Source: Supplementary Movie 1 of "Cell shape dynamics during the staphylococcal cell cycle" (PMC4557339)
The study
The authors use super-resolution microscopy to follow the shape and size of Staphylococcus aureus, a roughly 1 µm round bacterium, while it grows and divides. Its small size had made such changes hard to measure by conventional light microscopy.

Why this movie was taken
It is part of the basic description of the cell cycle in unmutated cells of strain COL. The cells were stained with Nile Red (red), a dye that labels the whole cell membrane, including membrane at a division septum (the cross-wall between future daughter cells). They were placed on an agarose pad containing growth medium and imaged at room temperature by super-resolution structured illumination microscopy (SR-SIM, lateral resolution about 110 nm). There is a single panel and one colour. Images are 3 min apart; the caption gives a total of 42 min, and the file has 14 frames. No clock is printed. Scale bar 1 µm.

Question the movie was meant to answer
How do the shape, size and membrane outline of individual S. aureus cells change over time as they grow, and when do any changes happen?

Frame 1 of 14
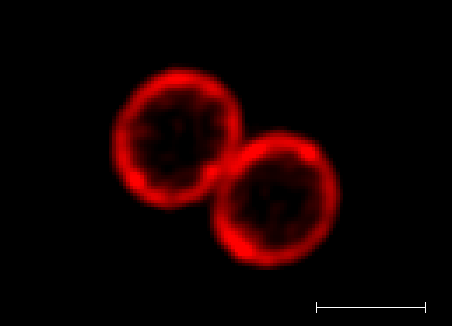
These are two *Staphylococcus aureus* cells, each a turgid sphere enclosed by a membrane and, outside it, a thick peptidoglycan wall that Nile Red does not report. Internal pressure stretches the wall, so a cell can change size or shape only as wall is synthesised and cut. In this species, work elsewhere shows that FtsZ assembles a ring at midcell and recruits the synthases, including PBP2, that build a septum inward. The finished cross-wall then splits, and each flat septal face becomes a curved part of a daughter's surface. The movie asks whether cells also enlarge or elongate between divisions, and when.

Both cells now appear to be before septation, the stage the study calls phase 1: each has a continuous peripheral membrane and no line of membrane crossing its interior. They are nearly round, about 1.2–1.3 µm across, and touch over a short stretch, so they are probably sisters from an earlier division, although that division was not filmed. Membrane signal is uneven, with brighter patches on roughly opposite sides of the lower cell. These could be early sites of septal ingrowth, but lipid or dye heterogeneity and SIM reconstruction could also produce them; only inward growth in later frames would decide.

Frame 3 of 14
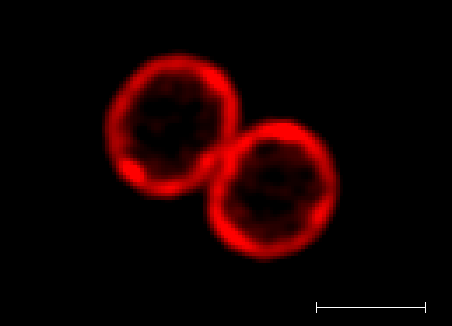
Over these 6 min both cells remain in phase 1, and neither has built a septum: the membrane still forms one closed outline around each cell, with no wedge or line across the interior. FtsZ could already be assembling at midcell, but a membrane dye would not show this until the membrane folds inward.

Both cells are already enlarging: each gains roughly 2–3% in length and the pair about 5% in area, with membrane and outer edge moving out together. The gain is small, but it fits insertion and remodelling of peripheral wall before any septum is visible. In other work, new peptidoglycan is inserted all over this species' surface throughout the cell cycle (PMC5821461).

Most membrane patches give no sign of septation. In the upper cell, a bright patch on its flank and another beside the contact persist without lengthening inward; in the lower cell, several shift or change brightness between time points, as uneven lipid, dye or reconstruction noise would. One differs: by frame 3 the lower cell has a new, slightly thickened patch opposite its contact, possibly a first infolding. The cells stay in contact without visibly flattening each other further.

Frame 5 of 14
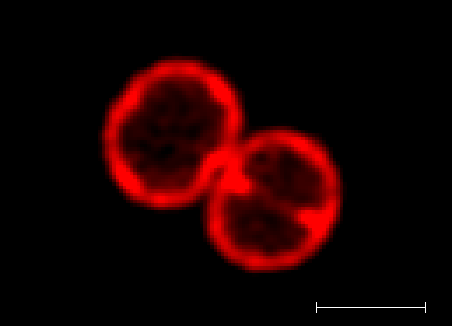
The lower cell has begun to divide, moving from phase 1 into phase 2. At frame 4 the membrane thickens at two opposite points, one of them the patch that appeared opposite the contact at frame 3, and by frame 5 both have become wedges reaching about 0.2–0.3 µm inward. They are probably one annular septum seen edge-on, the faint band between them being its parts above and below focus, so the centre is likely still open. FtsZ and septal peptidoglycan synthases, unseen here, probably drive this ingrowth. The brighter patches on the cell's flanks produced none.

The septum divides the cell roughly in half and runs nearly perpendicular to the contact face, as expected if these are sisters, since in this strain each division plane is perpendicular to the previous one (PMC7427965). The upper cell has no wedge yet, so the pair is not synchronous, but its membrane is now slightly thicker opposite the contact, as the lower cell's was two time points earlier.

Both cells lengthen by a further 4% or so across the division axis, so the surface keeps expanding while the lower cell builds its septum.

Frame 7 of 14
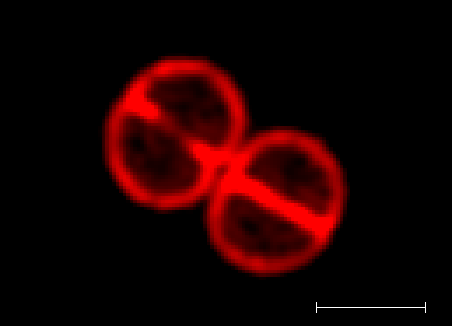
The lower cell has closed its septum and entered phase 3, while the upper cell has entered phase 2. In the lower cell, the gap between the wedges narrows from about 0.5 to 0.3 µm by frame 6, and a continuous bright membrane band spans the cell by frame 7. Visible ingrowth to closure therefore took about 9 min, although a pore smaller than the ~110 nm resolution could remain. The two compartments still share one rounded outline, so the cross-wall has not visibly split.

The upper cell's wedges appear at frame 6, about 6 min behind its neighbour's, and lengthen by frame 7, leaving a gap of 0.3–0.4 µm; the faint band between them suggests an open annulus. Its septum lies nearly in line with the lower one, strengthening the orthogonal-plane reading. The outer wedge grew where the membrane first thickened at frame 5, whereas the bright flank patch of the first frames, well away from this site, gave no ingrowth. Brightness alone is thus a poor guide to the division plane; inward thickening is a better one.

Both cells lengthen by another 3–4% across the septum, so peripheral wall keeps expanding during ingrowth, although the septum supplies most of the new membrane.

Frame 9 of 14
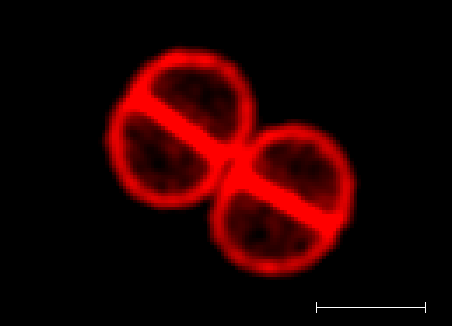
The upper cell has also closed its septum, so both cells are now in phase 3, each with two compartments still held in one envelope. The upper annulus was still open by 0.3–0.4 µm at frame 7, but by frame 8 a continuous band spans the cell. Ingrowth from the first clear wedges took about 6 min, against 9 in its neighbour, a difference comparable to the 3 min sampling. Septal synthesis, once under way, evidently completes the last part quickly.

Both cells keep lengthening across the septum, each by about 5% in these 6 min, while their width along the septum changes little, so they become more ovoid. Peripheral wall therefore goes on expanding after closure, at a rate not clearly different from before. Expansion mainly along one axis suggests insertion concentrated near the base of the septum; in other work PBP3 and RodA act there and drive the slight elongation of this species (PMC12272431).

Both bands look broader at frame 9, but the peripheral signal brightens too and the septal signal is saturated, so cross-wall thickening cannot be judged. The outline flattens where the upper septum meets the periphery, away from its neighbour, yet neither cell has split. Autolysins may be preparing that junction, but Nile Red cannot show this.

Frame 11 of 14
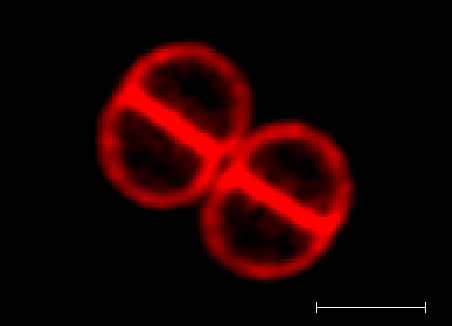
Both cells stay in phase 3, elongating slowly with their septa complete. Each lengthens by about 3% across the septum over these 6 min, as the two compartments bulge away from it, while the septum itself keeps nearly the same length. The gain is the same in both cells and continues the earlier trend of about 0.03 µm every 3 min, so it reflects steady peripheral wall expansion rather than something started by closure. Probably turgor stretches the lateral wall as synthases insert new peptidoglycan and hydrolases loosen the old.

The band broadening seen at frame 9 does not continue: the lower band narrows again as overall signal falls and the upper changes little, so it gives no evidence of cross-wall thickening.

Neither cell has split, 12 min (lower) and 9 min (upper) after closure was first seen. The outline remains flattened where the outer ends of the septa meet the periphery, with no open furrow, so the joining peripheral wall still appears to hold each pair of daughters together.

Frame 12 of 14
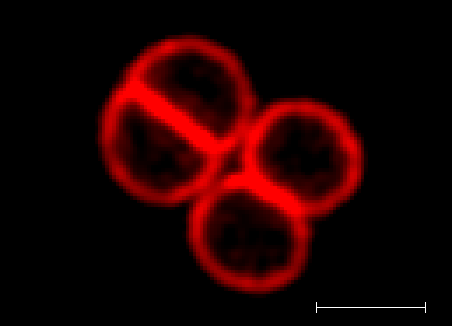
The lower cell's daughters have split apart within one 3 min interval, 12–15 min after their septum was first seen closed. At frame 11 they still shared a rounded envelope with no open furrow; now a deep notch separates them at the end away from the upper cell, a small gap opens at the other end, and their contact has shrunk from about 1 µm to 0.65 µm. No gradual constriction preceded this. In this strain, daughters pop apart in under 2 ms (PMC7427965): autolysins are thought to weaken the peripheral wall over the septum until stress cracks it. This event fits, though 3 min sampling cannot time it.

The outer notch is only slightly the deeper, and the line joining the daughters stays nearly perpendicular to the old septum. *S. aureus* daughters often stay joined by a hinge (PMC4999543), so one may remain near the neighbour, but no clear swing is seen here. Each flat septal face begins to bulge into a rounder surface, and the pair becomes roughly a quarter longer across the division plane. This probably reshapes existing septal wall rather than requiring a burst of synthesis.

The upper cell, whose septum closed later, remains unsplit in phase 3 and has lengthened a little more.

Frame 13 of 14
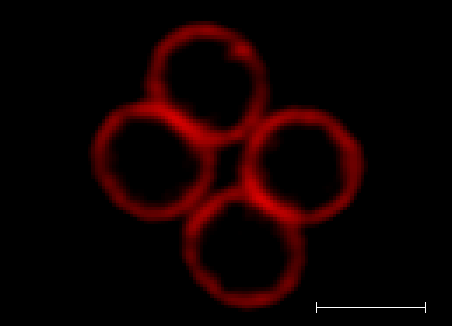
The upper cell's daughters have now split too, again within one 3 min interval and 12–15 min after their septum was first seen closed, the same delay as in the lower cell. The pairs closed and split about one frame apart, so the wait for cell-wall cleavage looks similar in both, within this sampling. Probably autolysins need that time to weaken the peripheral wall until turgor cracks it.

The unsplit, ovoid envelope of frame 12 becomes two rounded cells. Their contact shrinks to about 0.65–0.75 µm, and the pair lengthens by roughly a fifth across the division plane. The furrow opens to nearly the same depth at both ends, so this pair gives no clear sign of a hinge at one of them.

The lower daughters, already split, continue to round up: their centres move about 7% further apart, their contact shrinks slightly, and each becomes more nearly circular. The pop is thus followed by slower relaxation of the former septal faces. The gap between the four cells widens. All four are in phase 1. One upper daughter has a membrane patch projecting slightly inward; a single frame cannot show whether it marks a future septum.

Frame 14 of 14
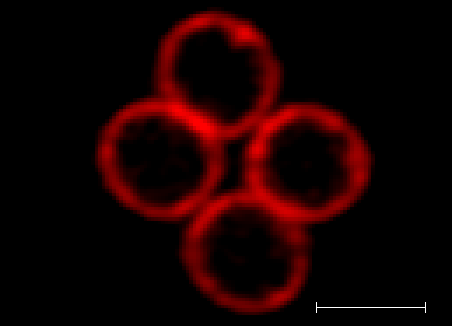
All four daughters remain in phase 1, with no membrane line crossing any interior, and they go on rounding after the fast splits. In both pairs the sisters' centres move another 6% or so apart, the contacts shrink by about 0.05 µm, and each daughter widens across its flattened side more than along it. Splitting therefore did most of the reshaping within one interval, but the former septal faces keep bulging more slowly, probably as turgor rounds wall that can still stretch or be remodelled. Sisters still touch over 0.6–0.7 µm, and residual wall may hold them. The daughters' outlines enlarge by only about 1–4%, too little over one interval to tell growth from rounding.

The upper daughter's inward-projecting patch persists and lies opposite its sister contact, where a septum perpendicular to the last one would meet the periphery. Since similar inward thickening preceded the wedges in both mothers, this is a plausible next division site, but it has not clearly lengthened and has no distinct opposite wedge.

Across the movie, the cells elongated slowly and steadily, closed their septa in 6–9 min, then changed shape abruptly at splitting and kept rounding afterwards.

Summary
*S. aureus* grows as a pressurised sphere inside a peptidoglycan wall, divides by building a cross-wall, then splits it so that septal wall becomes new daughter surface. FtsZ, wall synthases and autolysins probably drive this, but Nile Red shows only membrane. Two touching cells, probably sisters, began without septa (phase 1, 0 min) and were already enlarging. In the lower cell, opposed ingrowths appeared at 9 min and the septum looked closed by 18 min. In the upper cell this ran from 15 to 21 min. All the while both cells elongated across the division plane at about 0.03 µm every 3 min, with no clear change of pace when septa began or closed. The lower daughters split between 30 and 33 min, and the upper daughters between 33 and 36 min. Allowing for sampling, each pair waited 12–18 min between closure and splitting. The flat septal faces bulged at splitting and went on rounding, and four daughters in phase 1 remained in contact at 39 min.

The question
The movie answers it partly. It clearly shows that shape changes at two rates. Cells elongate slowly throughout: the upper cell lengthens by about 24% across its septal plane (1.28 to 1.58 µm, frames 1–12) and the lower by about 19% (1.25 to 1.49 µm, frames 1–11). The pair widens only about half as much along the septa, so both cells become more ovoid. Each small step is near the resolution of the images, but the steady trend is well above the scatter. They change abruptly at splitting, within one 3 min interval (lower pair frames 11–12, upper pair frames 12–13), when each pair becomes a fifth to a quarter longer; slower rounding follows. During septation (frames 4–8) most new membrane goes inward, but the outline still expands. Two cells, a flat view and no complete cycle cannot give volumes, phase durations for the population, or splitting speed; the companion 2 ms recording shows a pair parting between consecutive frames.

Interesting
Elongation here does not wait for septum closure. It starts before any septum is visible and runs mainly across the future plane, so wall synthesis may be biased toward midcell early. In other work PBP3 and RodA drive slight elongation by peripheral and periseptal synthesis (PMC12272431). Confidence is moderate for the trend and low for the cause. Track elongation from birth in many cells, with and without PBP3 or RodA.

The probable sisters kept their roughly 3 min offset from closure to splitting. Inherited autolysin levels or wall thickness could set a similar delay, or it could be coincidence; confidence is low with two cells and 3 min sampling. Measure delays in many sister and unrelated pairs, with and without autolysins such as Atl or Sle1. Any hinge is uncertain: the lower pair opened only slightly more at its outer end, and the upper pair almost equally at both.

Membrane patches were poor predictors of the septum when merely bright: the most persistent one in the upper cell lay well away from its division plane. Patches that thickened inward came just before wedges in both mothers. One upper daughter ends with such a patch opposite its sister contact (frame 14), plausibly the next division site. Confidence is low to moderate, because dye heterogeneity could mimic this. Image Nile Red with fluorescent FtsZ or EzrA, and follow patches through the next division.

